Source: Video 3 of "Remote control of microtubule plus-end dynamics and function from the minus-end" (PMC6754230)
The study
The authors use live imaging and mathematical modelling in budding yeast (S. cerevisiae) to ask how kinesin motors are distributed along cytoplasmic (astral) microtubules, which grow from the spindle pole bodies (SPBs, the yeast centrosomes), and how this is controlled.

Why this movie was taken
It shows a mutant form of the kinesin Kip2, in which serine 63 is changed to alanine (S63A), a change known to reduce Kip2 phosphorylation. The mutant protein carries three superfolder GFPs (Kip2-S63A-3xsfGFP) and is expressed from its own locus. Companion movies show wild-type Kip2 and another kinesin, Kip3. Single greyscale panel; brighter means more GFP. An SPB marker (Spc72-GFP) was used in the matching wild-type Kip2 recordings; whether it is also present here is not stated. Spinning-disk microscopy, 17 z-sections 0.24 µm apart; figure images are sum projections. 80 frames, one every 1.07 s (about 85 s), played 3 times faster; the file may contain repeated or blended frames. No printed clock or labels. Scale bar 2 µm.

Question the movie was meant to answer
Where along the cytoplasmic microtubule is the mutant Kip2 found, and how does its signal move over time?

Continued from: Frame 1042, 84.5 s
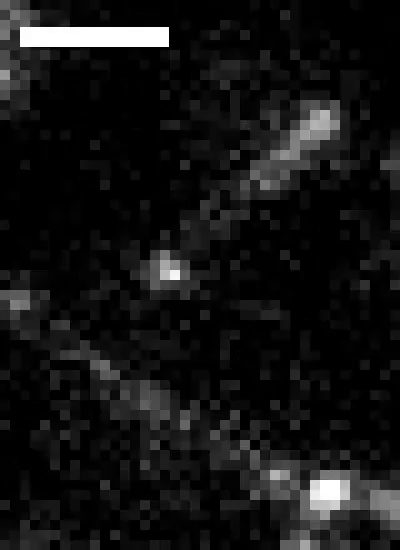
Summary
Kip2 walks along astral microtubules from the SPBs toward plus ends, supporting their growth and delivering partners that help position the spindle. From 0 s, Kip2-S63A lines two microtubules in a budded cell, one reaching into the bud and one crossing the mother. Each starts near a focus that is probably an SPB of a short spindle. The pattern is held still until about 12.6 s for annotation.

The bud microtubule then rocks about its SPB, and its motor-rich tip swings through the bud. Its projected length falls steadily from about 3.75 µm (12.6 s) to 2.7 µm (68.0 s), close to 1 µm/min, and ends near 2.8 µm; shrinkage, tilt or both could do this. The mother microtubule shortens from about 4.4 µm (0 s) to 3.6 µm (54.0 s), then recovers to 4.1 µm (84.5 s), suggesting slow plus-end dynamics. The spindle turns by close to 20° toward the line of the bud microtubule between 32.0 and 42.1 s. It shifts toward the bud at about 44.7 and 64.1 s but slips back each time, arguing against sustained pulling. The poles move slowly apart, from 1.6 to 2.0 µm. Motor stays enriched toward the outer ends throughout.

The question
The movie answers where fairly clearly. On the bud microtubule, Kip2-S63A is sparse just outside the SPB and about twice as dense along the outer shaft, with a compact peak at the plus end; this order holds in every recorded image. On the mother microtubule the dip beside the SPB and the tip spot are also there, but the shaft between is often nearly even and rises clearly only around 32–42 s. In the wild-type companion movie, one cell with a shorter microtubule, motor is strongest at the two ends and shows no outward rise between them. The mutant pattern therefore fits motors landing along the lattice as well as loading at the SPB. Other work supports this reading: S63-dependent phosphorylation by Mck1 lowers Kip2's microtubule affinity (PMC4657329), and wild-type Kip2 starts runs mostly at minus ends (PMC10130750). Slowing, overlapping microtubules and tilt remain alternatives, and one cell of each kind is not a comparison of populations.

Movement is faint but outward. Plotted against distance from the SPB, motor patches drift toward the plus end on both microtubules, most clearly on the mother one, at roughly 0.05–0.1 µm/s; paths beside the microtubules show no such drift. The best single case is a dense group about 2.2 µm from the bud-facing SPB near 28 s, which reaches the tip by about 38 s. Wild-type Kip2 walks at about 0.1 µm/s (PMC10130750), and one wild-type speckle in the companion movie starts beside the SPB and runs at about that speed. The mutant group becomes distinct only well out along the shaft, as lattice landing would allow, but its start cannot be pinned down.

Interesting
First, the bud microtubule's tip usually carries more motor than the mother's. The two poles may differ in supplying Kip2, or the microtubules in number or compartment. The difference is fairly certain, the cause not; marking old and new SPBs and tubulin across many cells would test it.

Second, the mother microtubule shortens and partly recovers while keeping a variable motor spot at its tip. Kip2 may stay on shrinking ends and help restart growth. In other work Bik1 holds Kip2 at plus ends, and without it the sharp tip peak is lost (PMC10130750); the compact tip here suggests that S63A leaves this hold intact. Confidence is low because tilt could mimic the length changes; 3D length tracking with a tubulin marker, in wild-type, S63A and *kip2Δ* cells, would test it.

Third, the bud microtubule swings and reverses within seconds, sometimes with spindle movement (44.7–48.6 s) and sometimes without (73.4 s). In wild-type cells such pivoting is driven largely by the Kar9 pathway, with a smaller dynein share (PMC3983083); passive pivoting is also possible here. The swings are certain, their cause is not; removing Kar9, or Num1 and dynein, in this strain would separate these.

